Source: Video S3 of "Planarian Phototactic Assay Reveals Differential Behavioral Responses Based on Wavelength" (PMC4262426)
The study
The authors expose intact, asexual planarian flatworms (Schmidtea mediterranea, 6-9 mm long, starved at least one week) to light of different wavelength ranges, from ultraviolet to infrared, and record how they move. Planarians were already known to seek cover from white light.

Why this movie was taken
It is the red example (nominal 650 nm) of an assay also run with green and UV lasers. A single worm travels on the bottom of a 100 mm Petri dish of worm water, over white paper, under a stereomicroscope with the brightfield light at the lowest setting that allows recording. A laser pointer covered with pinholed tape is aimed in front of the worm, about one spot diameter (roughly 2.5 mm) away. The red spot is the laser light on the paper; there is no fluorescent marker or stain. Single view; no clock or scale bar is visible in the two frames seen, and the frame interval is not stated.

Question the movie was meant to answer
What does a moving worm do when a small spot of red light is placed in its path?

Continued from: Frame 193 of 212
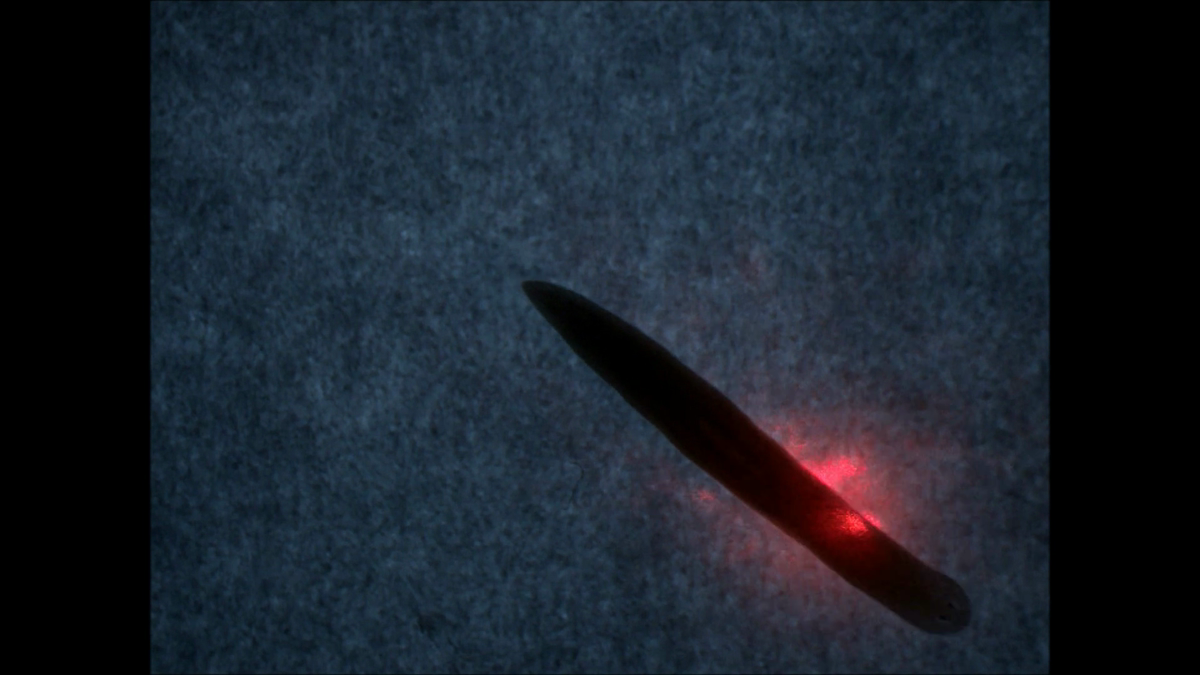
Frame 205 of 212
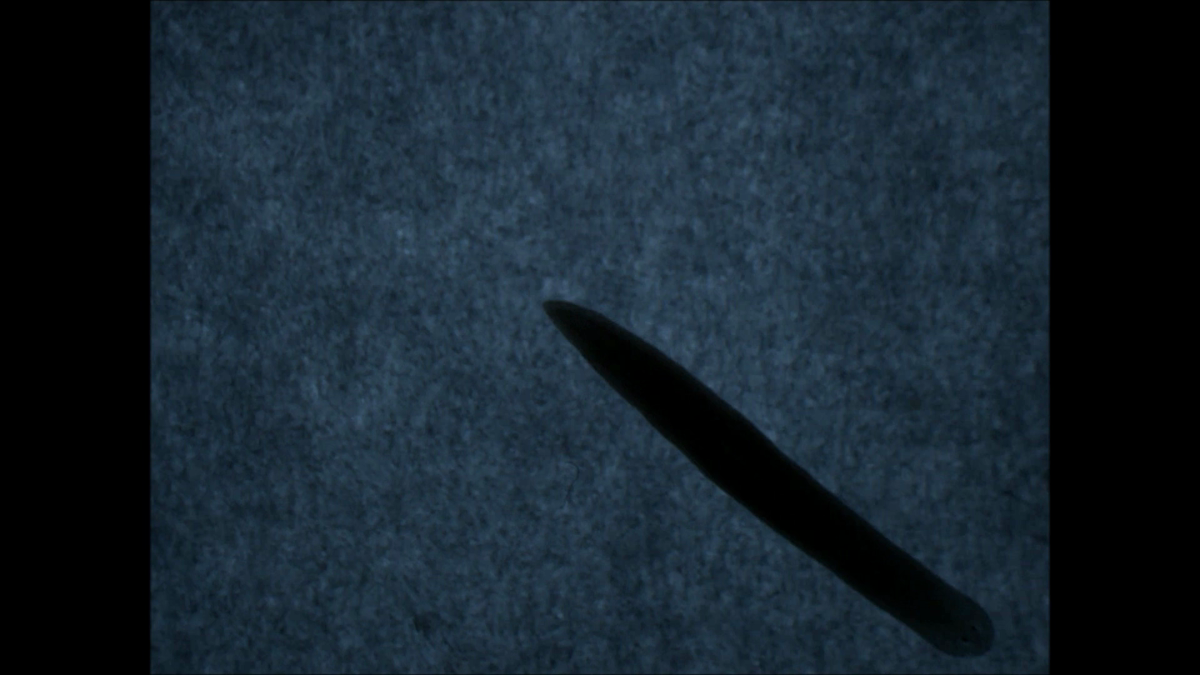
The worm glides on without visible change of heading or gait after the red light disappears, so the end of exposure produces no obvious off-response. The experimenter has evidently switched the laser off or moved it out of view. Head and tail each advance by about 5-6% of a body length over two jumps, much as they did under the beam, and the extended body shows no pause, contraction or humping. Ventral cilia therefore probably still supply the thrust, with little change in steering-muscle tone. The head tip drifts at most slightly to the worm's right, within earlier exploratory swings.

This works as a short control: had red been noticeably hurrying, slowing or deflecting the worm, its removal might have brought a change. The now unlit neck is about as broad as before the beam arrived, so it had not thinned. The slow stretch of the previous jumps has levelled off; one such coincidence cannot tie it to the light. The similarity supports weak drive of the avoidance circuit, but the light was on the front of the body, about a quarter of its length behind the eyes, when it vanished, so the off-test mainly concerns extraocular sensing and warming. Uneven jumps could still hide a modest change in speed.

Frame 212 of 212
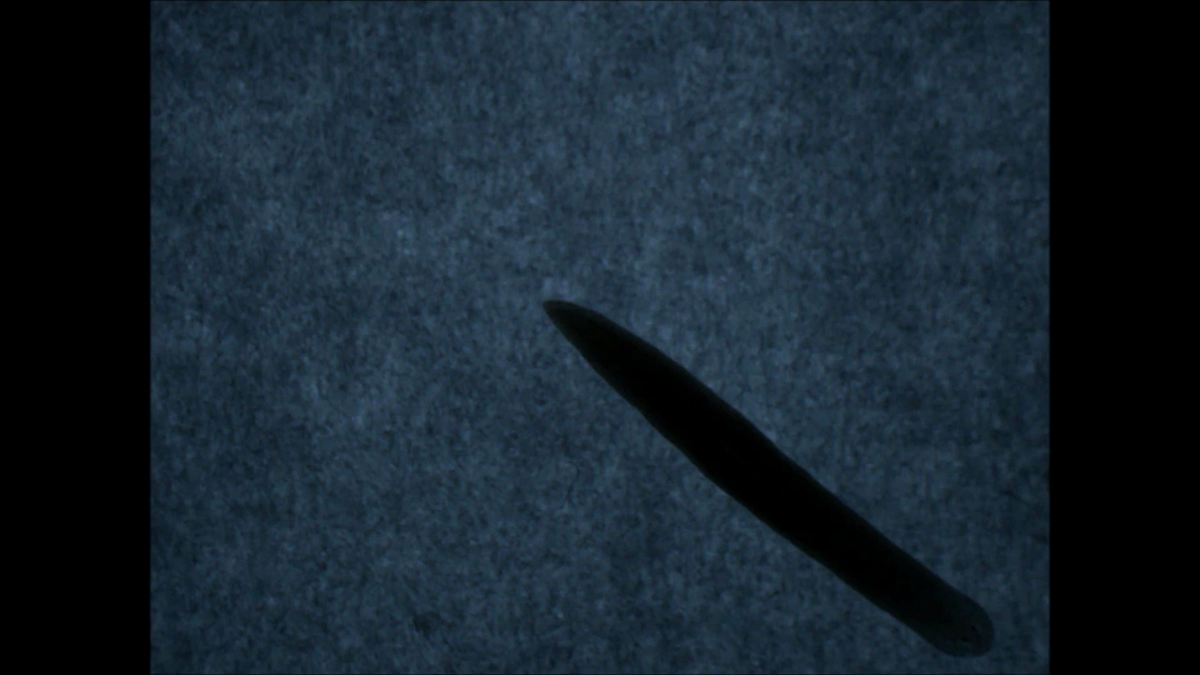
The worm shows no visible change in this last interval: head, tail and body outline hold the same position, with the laser still gone. Because the picture has repeatedly frozen and then jumped, this is probably a held image rather than a halt, so it adds nothing about a delayed response to losing the light.

Across the movie, this worm kept gliding, extended and without recoil or a clear turn away, while red light lay ahead of it, fell on its eyes and then on its neck and flank. That fits a weak drive from 650 nm light to the opsin-based avoidance circuit, and no effective extraocular or heat trigger at this dose. It does not show that red is undetected: small steering or speed changes could be hidden, and this animal's response to green or UV is not shown here to confirm it was able to escape.

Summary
A planarian compares light between its two pigment-cup eyes. From other work, opsin photoreceptors signal to the brain, body-wall muscle steers, and ventral cilia drive gliding on mucus. Real times are unknown, so I give frames. The worm glided throughout. From frames 8 to 85 it swung its head, first right and then left, showing no consistent relation to the spot that the experimenter kept moving; its heading then steadied (85-121). At frames 55 and 97-121 it closed much of the gap by its own travel. The experimenter then brought the beam onto the head (127-128), and both eyes lay in lit tissue through 139. Light next fell on the left neck and flank (145-198), then disappeared (199). The head advanced about 3% of a body length per new image during the approach, under the beam and after it. The body stayed smooth and extended, without humping, recoil or sharp turning away, so ciliary gliding probably continued. The final unchanged image (212) is probably a held picture. The simplest reading is weak red drive of the avoidance circuit.

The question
When a small red spot was placed in its path, this worm kept gliding: it approached the light and entered its halo (97-121), and did not recoil or turn sharply when lit on the head (128-139) or on the neck and flank (145-198). The clearest turn away (85) was small, continued an earlier swing, and stopped as the light came nearer (97). In the study's companion movies the assay does reveal avoidance: a worm meeting the green spot bends sharply and goes round it, and one meeting the UV spot folds back and reverses. A later study with this assay found no response to red in over 80% of 120 trials, no different from no light, although its red laser was the most intense per area (PMC5536891). The movie answers clearly for strong avoidance in this worm, but only partly for red sensitivity in general: there is one animal, the pointer moves, light dose is unmeasured here, and jumps hide brief changes. It shows neither attraction nor blindness to red.

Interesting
1. The eyes stayed dark within glowing head tissue (109, 139). Pigment cups probably still absorb red, so directional shading may survive while the photoreceptors respond weakly. I am fairly sure of the contrast, less of its meaning. Test with photoreceptor recordings or calcium imaging across wavelengths, matching photon dose.

2. The worm lengthened by roughly 15-20% from tail to eyes between frames 1 and 205 while its trunk narrowed. Most of this came at 19-73, before the beam touched it, and about 4% more at 163-193, with light on its flank, levelling off afterwards. Longitudinal muscle probably relaxed as circular muscle tightened while gliding settled; a weak response to flank light is possible, since mid-body near-UV evokes elongation in another planarian (PMC11879593). Confidence is high in the lengthening, low in its cause. Test by tracking length and width with the laser on, off and sham.

3. Head swings were largest early (8-85) and had already subsided by 85-121, before the beam reached the head, so direct exposure did not start the change. The worm may simply have settled onto a straight course, though dim scattered light could contribute. Confidence is low. Test with a fixed spot, randomised timing, many worms and eyeless animals.

